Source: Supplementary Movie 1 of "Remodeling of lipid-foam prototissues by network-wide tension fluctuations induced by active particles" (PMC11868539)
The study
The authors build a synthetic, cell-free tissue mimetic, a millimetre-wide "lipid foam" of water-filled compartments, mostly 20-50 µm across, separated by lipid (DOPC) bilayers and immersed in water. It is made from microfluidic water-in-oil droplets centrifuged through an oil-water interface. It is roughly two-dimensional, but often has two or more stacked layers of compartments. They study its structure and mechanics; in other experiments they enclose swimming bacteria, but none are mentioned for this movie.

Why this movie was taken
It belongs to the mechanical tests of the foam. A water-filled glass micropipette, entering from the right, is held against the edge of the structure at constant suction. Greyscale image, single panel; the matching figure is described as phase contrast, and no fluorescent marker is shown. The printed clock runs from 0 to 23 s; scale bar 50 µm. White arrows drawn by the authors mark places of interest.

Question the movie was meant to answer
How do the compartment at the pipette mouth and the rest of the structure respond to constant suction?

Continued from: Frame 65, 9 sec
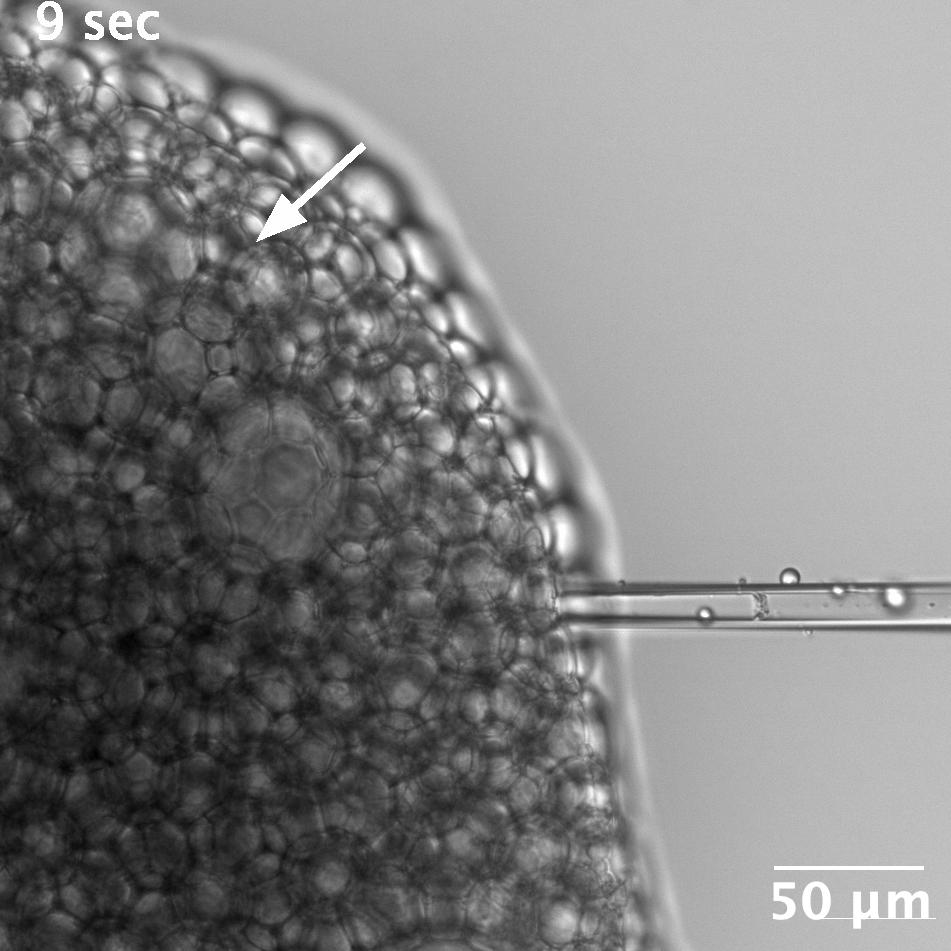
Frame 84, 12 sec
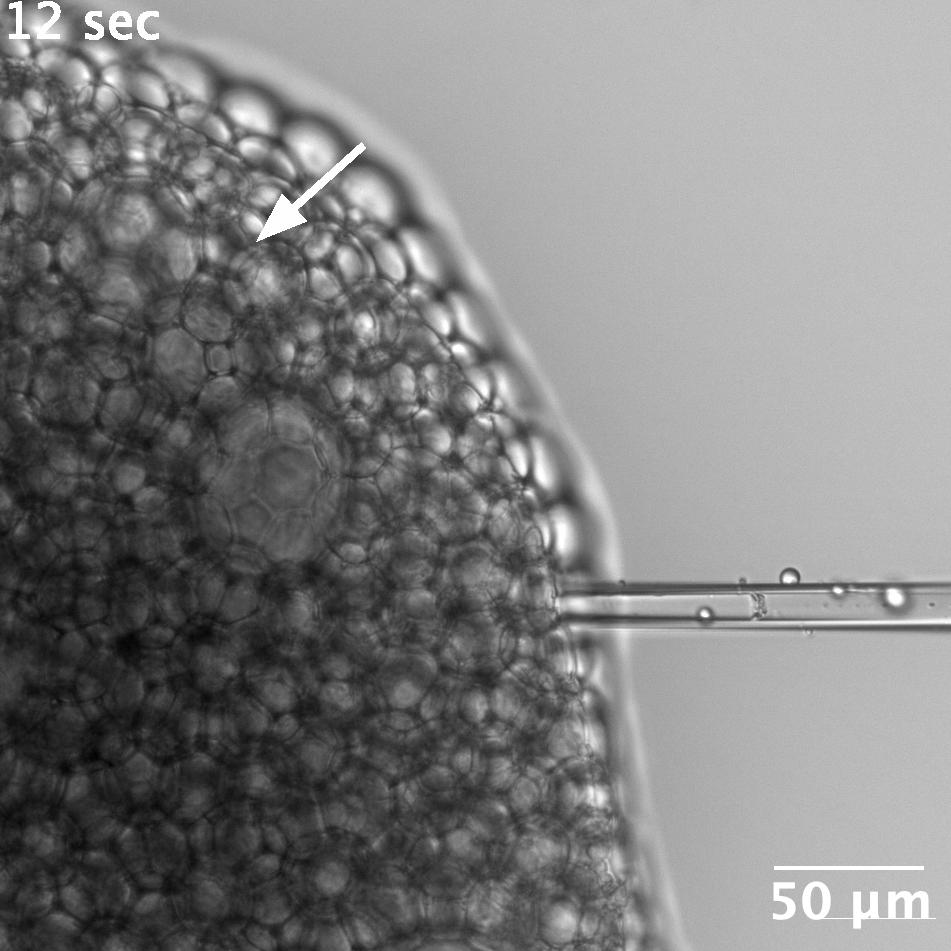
The foam's avalanche has run out, and the packing near the arrow has settled into a new arrangement that holds under continued suction. In the first fraction of a second, one last large step occurs about 100-115 µm from the mouth, in the band between the arrowed site and the rim: a small bright compartment and a curved film beside it replace the previous pattern. About a second later two or three contacts nearer the rim adjust slightly. After that the band, the rosette and the mottled compartment stay in place. One small exception lies much deeper, about 165 µm from the mouth, where a thin wall shifts across one compartment near 11 s.

The altered band does not return to its earlier pattern, so the change is plastic. Probably each failure released stored stress until most contacts lay below their yielding threshold, as in other foams that jam again after a burst; the isolated step in the interior suggests that some remain close to it.

The front in the pipette slips back by about 1 µm in the first second and then holds near 65-66 µm. Film tension probably balances the suction again, although a clog of lipid debris could also hold it.

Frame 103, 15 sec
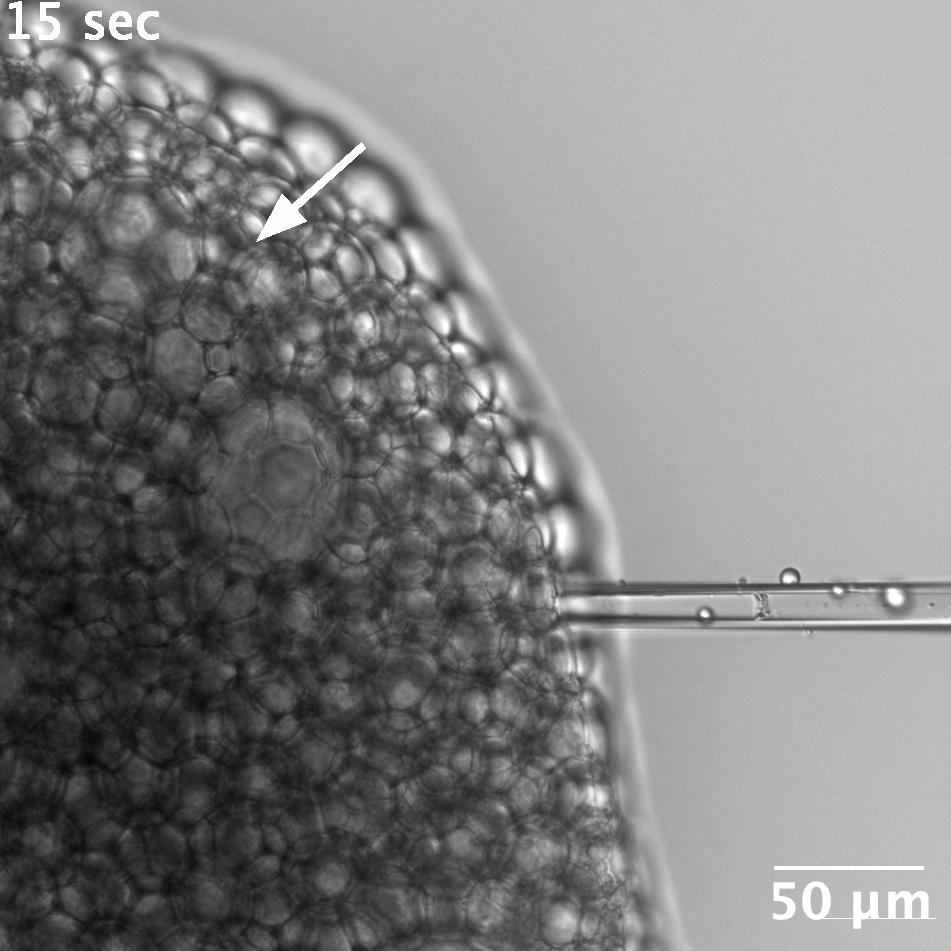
The foam is yielding again, now in its thick, dark interior inland of the rosette and level with the pipette, while the rim and the earlier failure sites hold. For about two seconds the interior changes only slightly. Then, from about 14.5 s, several small compartments roughly 105-165 µm from the mouth change their wall patterns in scattered steps. At one spot about 105-110 µm away, a dark junction appears and stays, so at least some of this is lasting.

The rosette and its neighbours stay sharp and in place, which argues against a focus change, but stacked layers hide whether contacts swap, films break or compartments slip between layers.

The front in the pipette advances only about 1 µm, to about 67 µm, without a jump. The tongue therefore probably creeps near balance while slowly redistributed stress tips weak contacts in the interior, although rearrangement unrelated to suction cannot be excluded.

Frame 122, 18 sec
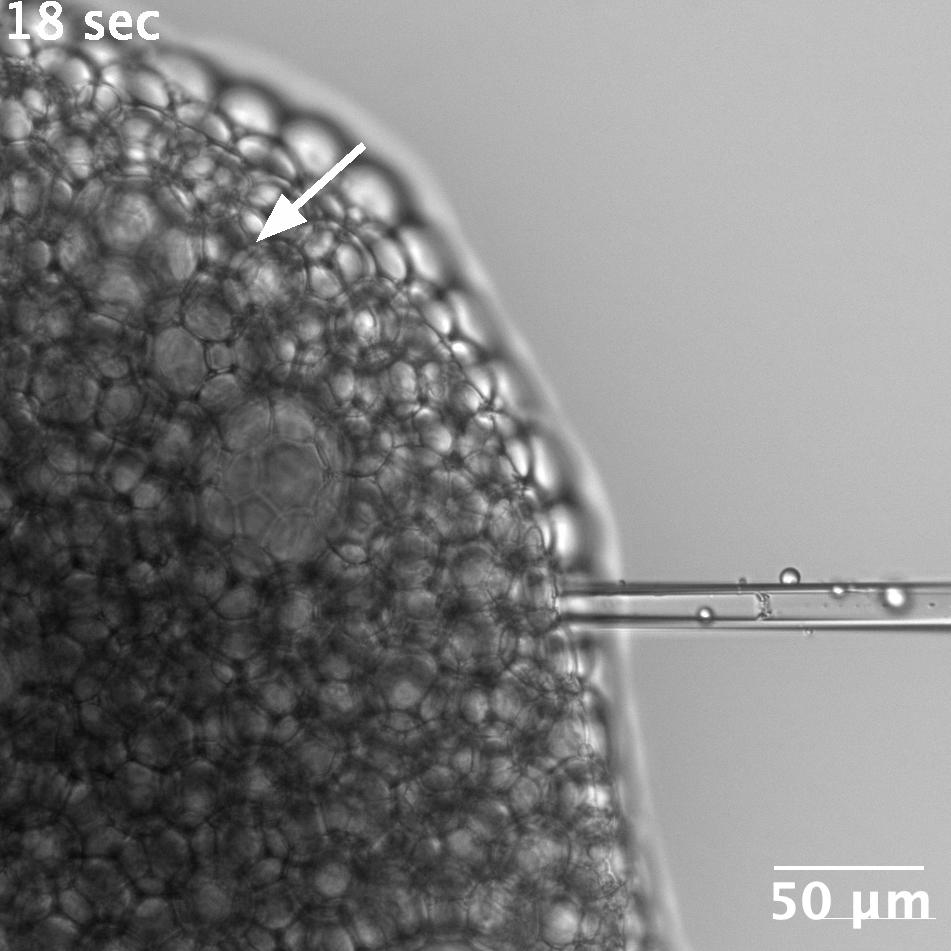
The foam now goes through its largest rearrangement of the deep interior, even though the tongue in the pipette has almost stopped. Between about 15 and 16.5 s, small compartments in the dark region inland of the rosette, roughly 125-175 µm from the mouth, change their wall patterns in quick succession; smaller steps follow to about 18.5 s. The dark junction that formed there earlier persists, so part of the reorganization is plastic. Much of the surrounding packing is pushed outward by about 0.5-1 µm, the rosette toward the rim and the deeper compartments away from the patch. The walls seen across the rosette also take up a new pattern, at about 16 and again near 17.5-18.5 s, but its outline holds.

Water should cross DOPC bilayers too slowly here for compartments to shrink or swell noticeably in seconds. Outward displacement would fit compartments squeezing in from a layer above or below better than a film rupturing and emptying one, but neighbour swaps could also spread the packing, and the stacking does not let us separate them.

The front in the pipette advances by less than about 1 µm, and the rim and arrowed site hold. Probably stress left by earlier failures is still tipping weak contacts in sequence, a kind of foam creep, although spontaneous ageing remains possible without an unloaded control.

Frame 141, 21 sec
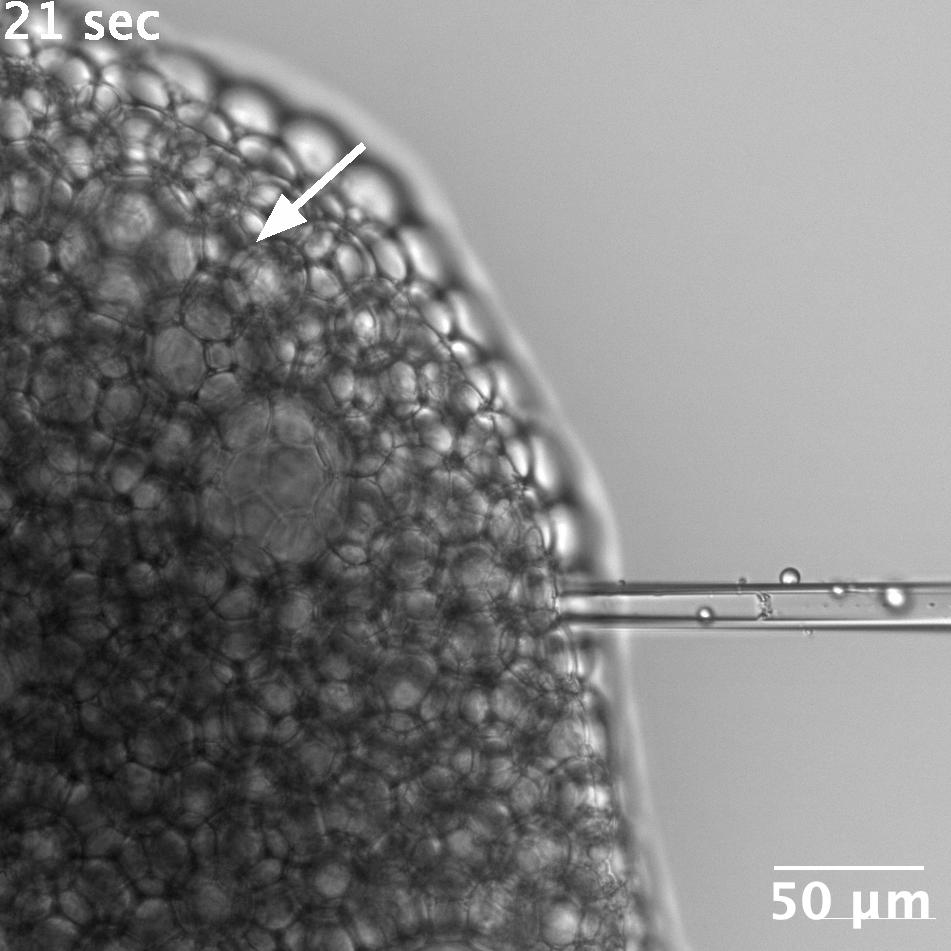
The foam has become nearly still. The only clear change is small and brief, near 19-20 s: the compartments wedged between the rosette and the next large compartment inland, about 110-140 µm from the mouth, shift slightly, and the gap beside one small square compartment closes a little. This could be a neighbour settling between layers or a film adjusting its angle; the change is too small to tell.

The rosette, about 45 µm wide, keeps both its outline and the faceted walls seen across it, including the doubled segment on its rimward side, so the large compartment and the smaller ones pressed against it are holding. The deep interior that had just reorganized also keeps its new pattern, so those changes were not a passing fluctuation.

The front in the pipette gains less than 0.5 µm, to nearly 68 µm. Probably the contacts left close to yielding are now few, so stored stress no longer spreads from one to the next; film tension, or a lipid clog, holds the tongue.

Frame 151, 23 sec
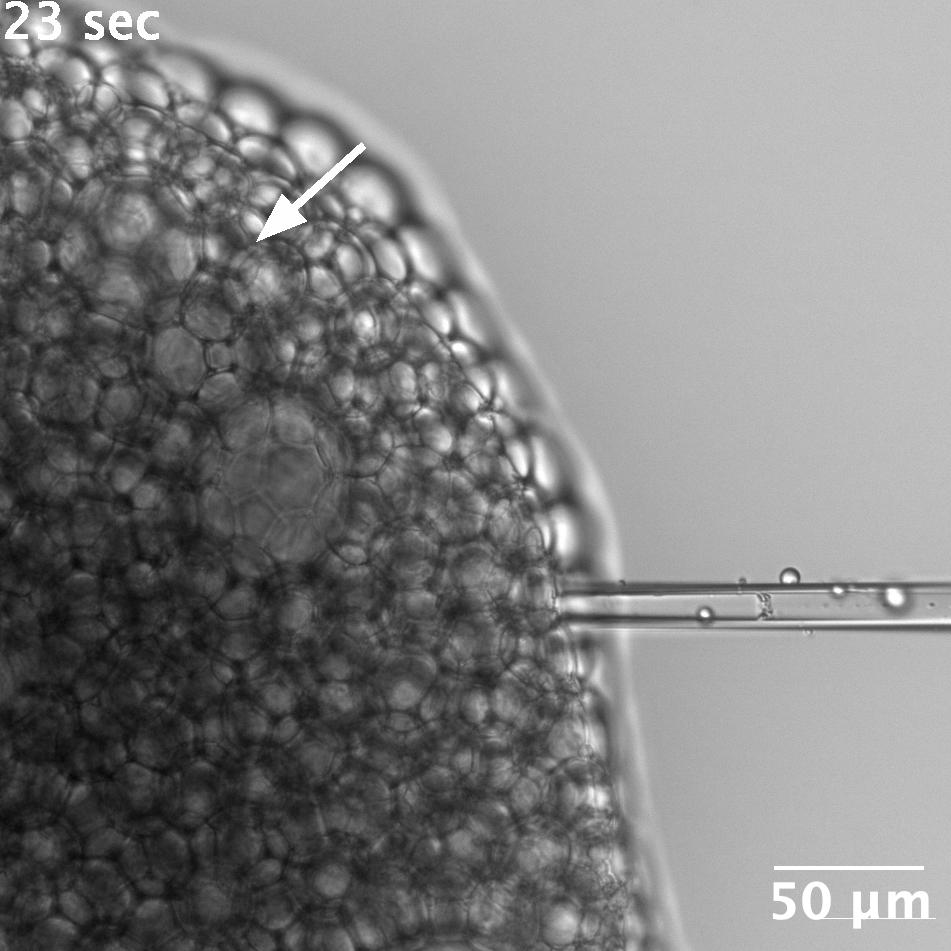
The foam ends the movie nearly at rest under continued suction, with no clear new rearrangement over the last two seconds. The front in the pipette stays near 68 µm, neither creeping nor slipping back measurably, so film tension probably still balances the pull, although a lipid clog could also hold it. The rosette keeps its last wall pattern, and the mottled compartment and the rim next to the mouth hold their places, so the earlier changes have not reversed while the load remains.

This calm need not be permanent: a nearly quiet spell around 10-14 s was followed by more yielding in the interior. Taken together, the movie suggests a plastic, foam-like response: the compartment at the mouth was probably lost and replaced by neighbours sliding in along the rim, and scattered contacts farther inside gave way in steps while the structure stayed whole. Without release of the suction or an unloaded control, recovery and spontaneous ageing remain untested.

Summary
The lipid foam is a cell-free packing of water compartments joined by fluid DOPC bilayers; film tension and adhesion hold it together. Bilayers stretch little before breaking, so large deformation requires spare lipid, contact swaps or rupture. From 1 to 4 s, suction probably drew the compartment at the mouth into the pipette as a tongue about 50 µm long that sped up, while packing beyond about 30 µm held. By 5 s, within a single 0.16 s step, that front had gone, probably through rupture or detachment, and the rim on one side slid toward the mouth. At once a second, ragged front entered and slowed smoothly near 60-65 µm, as though another compartment had resealed the mouth. Near 7 s a rim contact about 70 µm away snapped, and within half a second films about 140 µm away reorganized abruptly, with no jump of the front. Around 9 s, further steps spread between that site, the rosette and the rim. From about 14.5 to 18.5 s the deep interior rearranged, and the rosette's wall pattern changed with it. From 20 s the foam was almost still, its new arrangement retained and the front near 68 µm.

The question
The movie answers partly. The mouth compartment probably deforms, is lost by 5 s and is replaced by neighbours that slide in; the 3-6 s frames show this, but its own outline is never clear enough to separate rupture from detachment. The inflow is graded: in about 1.5 s the rim moves more than 4 µm close to the mouth, about 1 µm at 100 µm, and under 1 µm on the pipette's other side. The rest responds plastically: scattered contacts reorganize suddenly, as far as about 175 µm away, while most compartments move only by a micrometre or two. Comparing 0, 6, 9 and 17 s shows this best, and the 23 s frame shows that the changes persist and the structure stays whole under load. Stacked layers hide whether contacts swap, films break or layers slip. Without an unloaded control or release of suction, neither causation of the distant events nor recovery is established. About half a second is shown twice when the arrow moves at 6 s, so the apparent retreat of the front there is not real.

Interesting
First, yielding near the rim is one-sided. The packing between the pipette and the arrowed site flows and changes greatly, while the near-rim packing on the pipette's other side moves less than 1 µm and keeps its contacts. Pre-existing weak or stressed contacts may steer failure. Confidence is high for the asymmetry, low for the cause. Pull the same foam at several rim positions and map film tension from contact angles.

Second, failure near 7 s appears to travel outward, from a contact 70 µm from the mouth to one about 140 µm away, as separated swaps propagate in dry foams (PMC10042865). The order is clear, but the link is uncertain, because the far site had begun to shift near 6 s. Faster imaging of repeated pulls would show whether the order recurs.

Third, when the deep interior yields at 15-16.5 s, much of its surroundings is pushed outward by 0.5-1 µm, while the front hardly moves. Compartments may be squeezing in from another layer as delayed creep. Confidence is moderate for the displacement, low for the mechanism. Fast confocal imaging, with unloaded and single-layer controls, would separate slip, rupture and spontaneous ageing.

